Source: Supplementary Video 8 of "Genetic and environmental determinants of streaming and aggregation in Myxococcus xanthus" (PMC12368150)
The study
The authors film starving swarms of the rod-shaped soil bacterium M. xanthus on agar. They set measurable criteria for a "stream" (cell movement, local alignment, local density and persistence in place) and ask how streams relate to aggregates, the cell-dense regions that can mature into fruiting bodies. They compare wild type with mutants in the two motility systems, adventurous (A) and social (S).

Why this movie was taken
It shows strain DK1253 (tgl1-; A+S-), which lacks S-motility and pili but keeps A-motility, at low cell density (2.0 x 10^9 cells/mL) on TPM starvation agar. Single panel, 400 by 400-pixel crop of a larger field, tdTomato fluorescence in greyscale. In the stream-detection movies about 1 cell in 20 expresses tdTomato; the other cells are unlabelled, so dark areas are not necessarily empty. One frame per minute, printed clock 0 to 409 min. "Pre-stream" is the authors' printed label for the initial phase. Scale bar 50 µm.

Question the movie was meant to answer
Without S-motility, how do the movement, alignment and distribution of starving cells change over time, and do streams or aggregates form?

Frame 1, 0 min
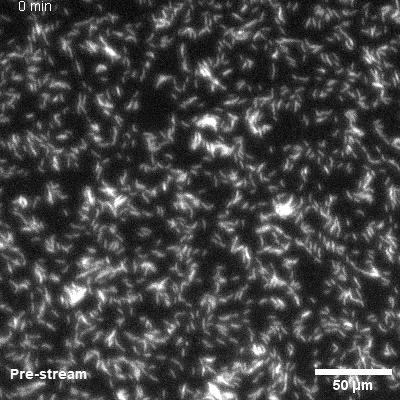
These starving *Myxococcus xanthus* cells are flexible rods that must glide over agar to gather, and at this moment they are scattered without a shared direction. Wild-type cells move with two engines. In S-motility, type IV pili extend, attach to neighbours or matrix and retract; in A-motility, Agl-Glt complexes grip the substrate and, powered by proton motive force, push the cell along its long axis. DK1253 lacks Tgl, a lipoprotein needed to assemble the PilQ pore through which pili exit, so only gliding remains. In other work, collisions, slime-trail following and Frz-regulated reversals align gliding rods, while starvation signalling drives aggregation. The movie tests whether A-motility alone can produce streams or aggregates at low density.

The tdTomato-expressing rods, several micrometres long, point in many directions. Neighbours lie side by side in small rafts, so alignment reaches only a few cell lengths, and no continuous stream crosses the field. A few compact bright patches, roughly 10-15 µm wide, are probably clumps of overlapping labelled cells left from spotting rather than developmental aggregates, although unusually bright cells could contribute. Unlabelled cells may occupy the dark gaps, and a single frame cannot show whether any cells are moving yet.

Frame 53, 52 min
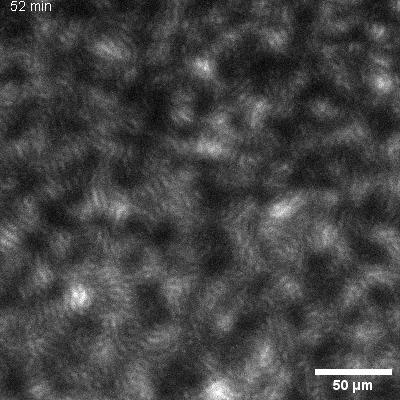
The DK1253 cells stay almost where they were, so A-motility has not yet carried these starving cells into streams or aggregates. Their rods lose sharp outlines within 2 min, sharpen partly at 8 min, then blur steadily across the whole field. Average tdTomato brightness does not fall, so this is focus drift rather than cells dispersing or losing the marker.

The coarser pattern still reports how little the cells move. Measured shifts are only about 0.3 µm per minute, close to the smallest this blur allows us to measure, and most crowded and cell-poor patches of 0 min are still recognisable at 52. The cells may be settling on the agar or shuffling back and forth without net transport; single rods are too blurred to tell. Faint striations could come from aligned neighbours, but also from optical fringes, so alignment cannot be judged here.

Several original clumps stay in place and one becomes elongated, which fits leftover clumps better than new recruitment centres. The authors' "Pre-stream" label ends after 29 min, yet no stream is evident.

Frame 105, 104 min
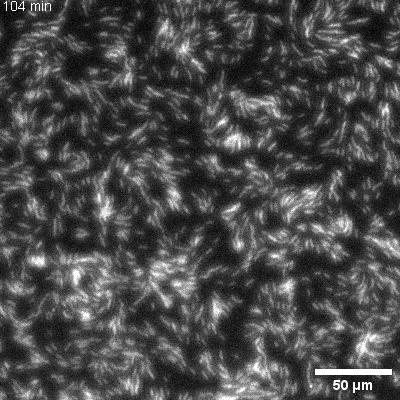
The DK1253 cells begin to move and align with their neighbours, and the first coordinated motion appears. Sharp rods across the field at 61 min confirm that the earlier dimming was focus loss. Typical movement rises from about 0.4 µm/min then to nearly 0.6 by 104. At first it rarely keeps one direction for more than a minute or two, as expected if the gliding cells often reverse or stall.

Neighbours already share orientation over about 10 µm better than at the start, forming bands, arcs and fans that clash at their borders. A three-armed junction of bent, end-to-end cells lasts from 61 to about 78 min and is gone by 82, as expected where differently aligned domains meet. A large cell-poor gap partly refills and a bright clump beside it disperses.

From about 84 min, cells start to circle counterclockwise around a ring at 0.4-0.5 µm/min, and below the former junction a lane begins to advance steadily in one direction. Gliding and collisions probably suffice to start this shared motion without pili; no aggregate is evident.

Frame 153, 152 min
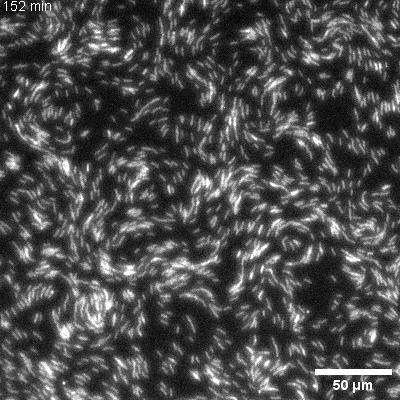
The DK1253 cells now glide in sustained, one-way lanes and rotating whorls, so A-motility without pili produces directed collective transport as well as alignment. When focus returns at 122 min, an incomplete ring about 45 µm wide is clear, and its cells circulate counterclockwise, speeding up from about 0.5 to 1.0 µm/min by 152.

A central column of cells starts to glide steadily toward the middle of the field between about 107 and 125 min and reaches 1.2 µm/min by 152. Below it a second lane, which will be called the bowl, sweeps sideways at up to 1.4 µm/min and from about 142 turns along a limb that runs back antiparallel to the column. The upright band at 144 looks partly broken at 152 because cells thin out within the lane, but those present keep moving the same way.

A second whorl beside the bowl, clearest from 144 min, also turns counterclockwise. Flexible rods probably bend along neighbours and slime, so that lanes curve into loops. The dense swirl patch begins to rotate too, without steady growth, so it is at most a candidate aggregate.

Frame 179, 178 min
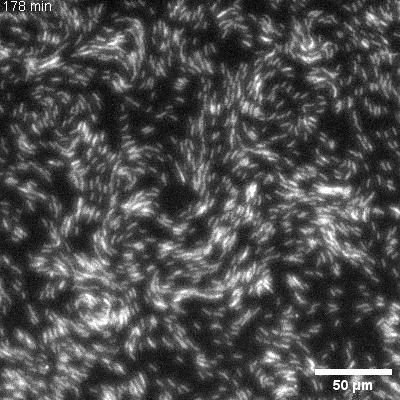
The DK1253 cells strengthen their lanes into fast, antiparallel streams, still without a compact aggregate. The column advances at about 1.6 µm/min, the U-shaped bowl at 1.9 and its rising limb at 1.1, while cells just outside the bowl glide the opposite way at 1.4-1.6 µm/min. Each lane keeps its direction for the whole interval, so few cells can be reversing within it; side-by-side rods moving together explain why the U-shaped band stays traceable though wavier by 178 min.

A tight raft shows this cohesion directly. It leaves the foot of the column at 154 min, crosses the central gap and reaches cells at the gap's far edge by 178, covering a net 33 µm, about 1.4 µm/min, while its cells reorient. Contact and shared slime probably suffice to hold neighbours together for minutes without pili.

The smaller whorl beside the bowl breaks up by 161 min, but the ring keeps turning, now at about 1.5 µm/min; blur by 178 only softens its outline. The swirl also rotates, counterclockwise at about 0.8 µm/min, without clear growth.

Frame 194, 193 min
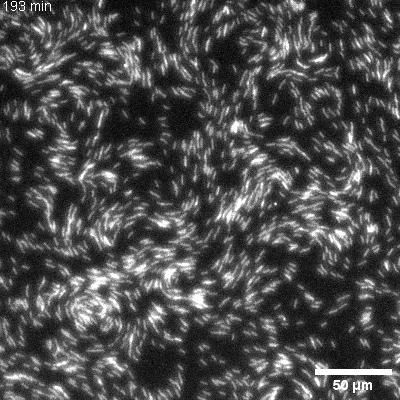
The DK1253 cells keep streaming along the same lanes while individual arrays pass through them, so gliding maintains the traffic pattern even as its visible texture changes. Flow maps about 12 min apart nearly coincide: the column still advances at 1.5 µm/min, the bowl at 1.4-1.7 and its rising limb near 1 µm/min. The U-shaped band looks fragmented after 186 min because aligned groups separate as they travel, and the diagonal band about 50 µm long, prominent by 188, is a group on the rising limb. Cells leaving the column curve into the central gap and partly fill it as a wider gap opens behind.

Outside the bowl, some cells of the opposite lane turn sharply into the bowl, forming a small hook; a bright cluster about 10 µm wide gathers beside it by 190 min, perhaps because traffic slows there. In other work, simulated gliding rods align by collisions alone only if reversals are suppressed, or also need slime trails (PMC4550276); either could act here.

Sharper focus at 183 min shows the swirl as concentric rods about 40 µm across. It rotates counterclockwise at about 1.1 µm/min and the ring at 1.6, without clear growth, so aggregation remains unproven.

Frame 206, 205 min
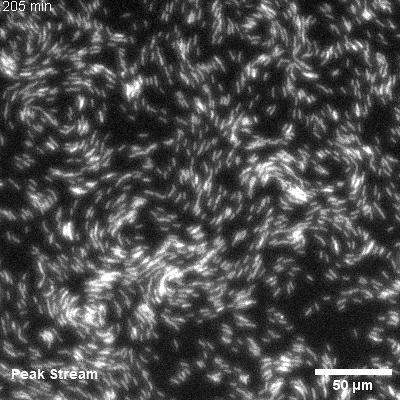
The DK1253 cells now occupy a connected set of moving lanes as the authors' "Peak Stream" label begins at 200 min, showing stream-like organisation without pili. The label presumably marks the maximum of their stream measure over the larger field; local alignment here is no stronger than at 183 min, and no single straight stream crosses the crop. The column advances at about 1.5 µm/min, the bowl at 1.4 and its rising limb at 0.9.

By 197 min, end-to-end and side-by-side rods link the swirl to the hook in a band about 70 µm long, wavier but traceable at 205. The hook nearly closes around a small gap at 195, then reopens into a C-shaped array where cells of the opposite lane turn into the bowl. Farther along the flow, the diagonal band on the rising limb bends into an arch ending in a bright cluster. Flexible gliders probably follow neighbours and slime around these turns.

The ring and swirl keep circulating counterclockwise at about 1.5 and 1.2 µm/min. The cluster beside the hook disperses by 197 min, so local crowding remains reversible, with no clear aggregate.

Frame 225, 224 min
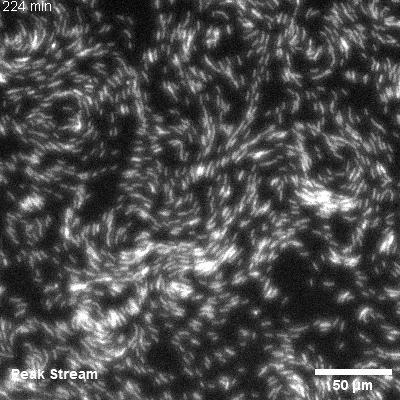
The DK1253 cells keep gliding along the established lanes, now packed into longer visible bands during the authors' peak window. The C-shaped hook stays recognisable to about 211 min, then opens; by 218 side-by-side and end-to-end rods form a wavy band about 75 µm long along the bowl, where cells advance at 1.2-1.5 µm/min. Cells arriving from the column fill the gap above as nested U-shaped arcs while another gap opens beside them.

Within the column, narrow files converge into a fan by 218 min, one reaching about 70 µm by 224, and the lane keeps moving toward the bowl at 1.3-1.5 µm/min. Single-file trains suggest slime-trail following, though slime is unlabelled here.

The ring tightens into concentric arcs and turns counterclockwise at 1.1-1.5 µm/min. The swirl opens into a curved band after 214 min but still circulates at about 1.1 µm/min. The bright cluster at the end of the arch shifts about 15 µm onward and widens to nearly 40 µm, in the direction its neighbours flow. It is therefore probably a travelling crowd of cells rather than an established aggregate.

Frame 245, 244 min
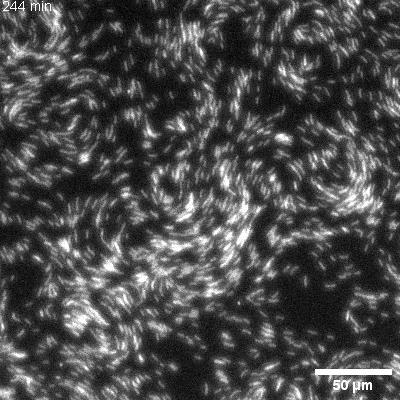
The DK1253 cells sustain directional streams through the end of the authors' peak window, even as the straightest files curve or lose continuity. "Peak Stream" is last shown at 229 min; files in the column blur together soon afterwards, yet its cells still advance at 1.1-1.3 µm/min and the bowl at about 1.2. The main weakening is on the bowl's rising limb, where flow falls to 0.1-0.2 µm/min around 236 min. This may let cells crowd behind it: the band's dense end steepens, and by 244 nested arcs about 75 µm across curve beneath a small central ring.

Flexible rods probably keep tracking curved neighbours and slime, turning a straight band into the rim of a bend without stopping the traffic. The ring and swirl still circulate counterclockwise at about 1 µm/min.

The crowded cluster beyond the arch stays compact until about 234 min, then moves on and spreads along a curved array that by 244 is a whorl about 45 µm wide. This weakens its case as an aggregate; without pili, cohesion may be too low to hold it.

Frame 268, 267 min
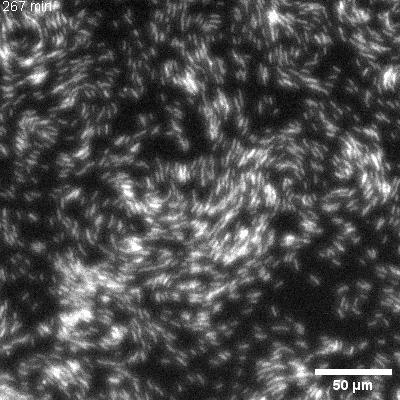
The DK1253 cells merge their central arcs into a broader flowing domain, so directed gliding continues after the authors' peak label has gone. The small central ring opens by 248-252 min, a passing eddy. By 259 nested, bowl-shaped arcs span roughly 100 µm; their lower layers move one way at 1.0-1.3 µm/min, while cells delivered by the column move back the opposite way along the upper layers. Two antiparallel streams can thus share one smoothly aligned domain.

The column thins: a cell-poor gap opens along part of it from about 255 min, bordered by upright, side-by-side rods, and its flow falls to about 1 µm/min without changing direction. Supply from upstream may have dropped briefly. Across the field, very cell-poor areas now cover about 6%, up from about 1% in the first two hours, so cells are being redistributed as well as aligned.

The whorl beyond the arch turns counterclockwise and stays recognisable until 263 min, then loosens into an upright band. The ring keeps turning at about 1.3 µm/min. A compact cluster about 10 µm wide holds its place from 256 to 267 min, too briefly to call an aggregate.

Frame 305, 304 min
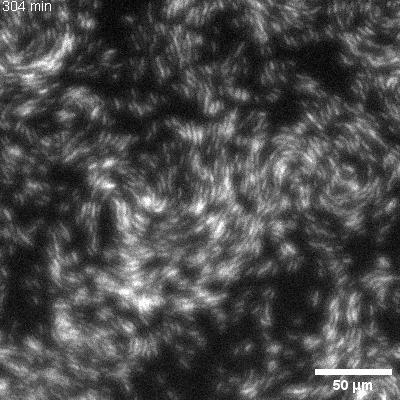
The DK1253 cells keep their broad central domain flowing while rebuilding its edges, so A-motility maintains a traffic pattern for longer than its local arrays last. The bowl-shaped arcs remain traceable from 267 to 304 min, and cells in their lower layers glide steadily at 1.2-1.5 µm/min. The column slows to about 0.8 µm/min near 280, refills its gap and recovers by 304, never changing direction.

The swirl closes again by 273-279 min, about 40 µm across, beneath a bright rim. By 286 that rim is a nearly straight band about 55 µm long ending in a Y-shaped junction; it breaks up by 292, and the swirl loosens and slows. The bowl and the adjacent side of the swirl glide in opposite directions while cells on the rim hardly move, so the rim is probably a shear seam rather than a stream.

Beyond the bowl, adjoining curls develop into concentric arcs spanning about 75 µm by 304, where cells rising from the bowl turn clockwise at about 0.9 µm/min. The compact cluster seen at 267 disperses by 273, and a bright spot beneath the bowl lasts from 292 to 304, too briefly to show aggregation.

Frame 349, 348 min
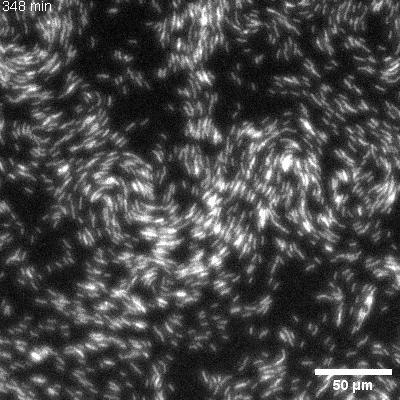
The DK1253 cells concentrate into their flowing lanes while the flanks empty, so the column becomes a distinct one-way stream without pili. When focus returns at 305 min, neighbours share orientation more widely than at any earlier sharp frame. The column, 25-30 µm wide and clear from about 311, advances toward the bowl at 1.5-1.7 µm/min with almost no cells moving back. By 348 labelled-cell signal in its core is about three times that of its flanks, up from about 1.6 times at 304.

At the column's foot, cells turn along the upper side of the bowl, pass over a first arch, come down and re-enter the bowl's lower layers in the opposite direction. The S-shaped path visible by 348 is therefore a circuit for moving cells, which replace one another as the path persists. From the bowl they climb its rising limb and turn clockwise over a second arch at about 1.1 µm/min.

The bright spot beneath the bowl spreads by 333 min, so it was not a stable aggregate. The ring keeps turning at about 1.2 µm/min. The second arch has a bright core about 10 µm wide, still only a crowding candidate.

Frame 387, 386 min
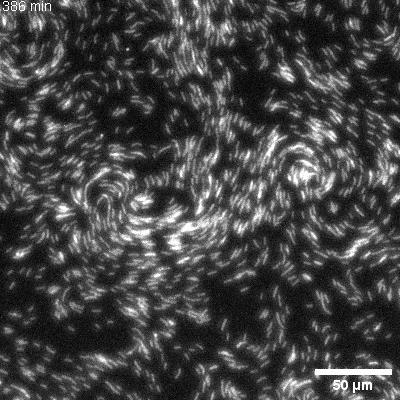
The DK1253 cells keep a winding circuit of column, first arch, bowl and second arch in motion, so A-motility holds a large-scale layout while the rods within it are replaced. The column narrows and sends thin files into the bowl by 361-367 min, then loosens and widens by 380-386; throughout, it moves the same way, slowing from about 1.3 to 1.1 µm/min.

Where the column meets the bowl, labelled-cell signal rises to about 2.7 times the field average at 360-376 min before easing to 2.4. Cells turn sharply there and keep passing through, so this is probably a traffic jam at a lane junction; it is the strongest crowding candidate so far.

The first arch curls into a ring by 361-373 min, still about 30 µm wide at 386, and turns counterclockwise. In the second arch the bright core opens into a fan of rods, then tightens after 373 into a clockwise whorl nearly 40 µm across. In other work, comet-shaped defects draw cells inward (PMC11754464), but here cells circle the arch at about 1.2 µm/min with almost no net inflow. Most rods remain distinguishable and no compact aggregate is evident. The long-lived ring slows markedly.

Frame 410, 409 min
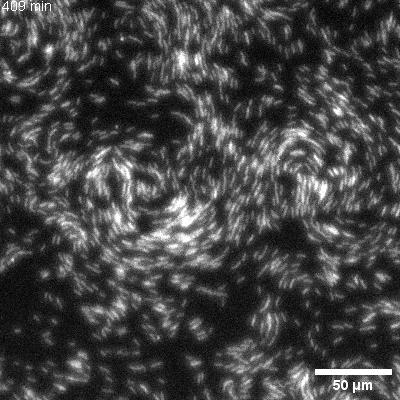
The DK1253 cells end the movie streaming but not aggregated: the column still moves toward the bowl at 1.1-1.4 µm/min, and cells still glide through the bowl and around both arches. The column bends into a band feeding the bowl by 401-405 min. Its direction has never reversed since it began flowing soon after 2 h, so this lane has lasted more than four and a half hours with cells continually replaced.

The second arch's dense core opens from 394 min, and by 405-409 upright rods lie beneath a cap of concentric arcs about 35 µm wide. Its cells circle clockwise at about 1.1 µm/min with little net inflow, which explains why it does not compact steadily. The first arch's ring opens toward the bowl by 390-394, then becomes a taller arch beside a small new whorl. Crowding returns where the column turns into the bowl, reaching about 2.8 times the average, but its rods stay aligned and moving. The long-lived ring has nearly stopped turning.

Gliding, collisions and probably slime-following thus suffice for persistent streams. Some S mutants also lack cohesive matrix, though others, such as pilA, can aggregate with A-motility alone (PMC7363006); weak cohesion is therefore only one possible reason no compact aggregate forms here.

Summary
Starving DK1253 cells lack Tgl and so have no functional pili; they can only glide by A-motility. Over about three hours they change from nearly stationary, disordered rods into one-way streams and rotating whorls. Flexible rods probably align through collisions and slime-trail following; slime and unlabelled cells are not visible here.

For the first hour the cells shift only about 0.3 µm/min and keep their starting pattern, although blur limits this measurement. From 61 min they move more, at first without lasting direction. From about 84 min one ring turns counterclockwise, and by 104-142 a column, a curved bowl and the bowl's rising limb become lanes of steady flow. Typical speed levels off near 1 µm/min by 180 min, with lanes at 1-2 µm/min, and movement then mostly keeps its local direction.

The authors label "Peak Stream" from 200 to 229 min, but the flow persists afterwards. By 348 the cells follow a winding circuit from the column over a first arch, through the bowl and over a second arch. The column never changes direction between about 2 h and 409 min. Bands, hooks and clusters come and go because groups travel through the lanes.

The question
Without S-motility, movement, alignment and patchiness all increase, and streams form. Shared orientation at 10 µm spacing roughly doubles by 61 min, nearly doubles again by 183 and is highest at 305. Very cell-poor areas grow from about 1% of the field in the first two hours to about 10% by 409. The column, bowl and rising limb show directed movement, alignment and persistence; the authors' numerical thresholds were not applied here. In the wild-type movie at the same density (Supplementary Video 1), cells move faster but keep direction much less, and a nascent aggregate starts around 260 min.

No compact, lasting aggregate appears here, as the authors' legend also states. Crowding at 224 min travels on and spreads by 244, the second arch's core tightens and reopens (348-409), and cells crowd but keep moving where the column meets the bowl (360-409). One crop and sparse labelling leave aggregation elsewhere, later or at higher density open.

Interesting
1. The lanes outlast the "Peak Stream" label by three hours while cells turn over, with few reversals and antiparallel neighbours. The persistence is clear; its cause is a guess. In simulations, reversals destroy alignment unless cells follow slime trails (PMC4550276). Track single cells in A+S- strains with normal, rare or frequent reversals, and image slime with a fluorescent lectin.

2. The second arch resembles a comet-shaped defect, but cells circle it at over 1 µm/min with almost no net inflow, whereas denser layers show inflow (PMC11754464). Turning traffic may prevent compaction. I am fairly sure of the circulation, less of the consequence. Map velocity and total density with all cells visible, and compare wild type and a tgl+ complemented strain.

3. Labelled rods often lie in side-by-side ranks, even at cell-poor borders (152, 304 and 409 min). Unlabelled cells may fill the spaces, or cells may remain together as they travel, as the raft did from 154 to 178 min. The ranks are clear, their cause uncertain. Mix two differently labelled populations with a third label for all cells, and compare neighbour identities with random mixing.

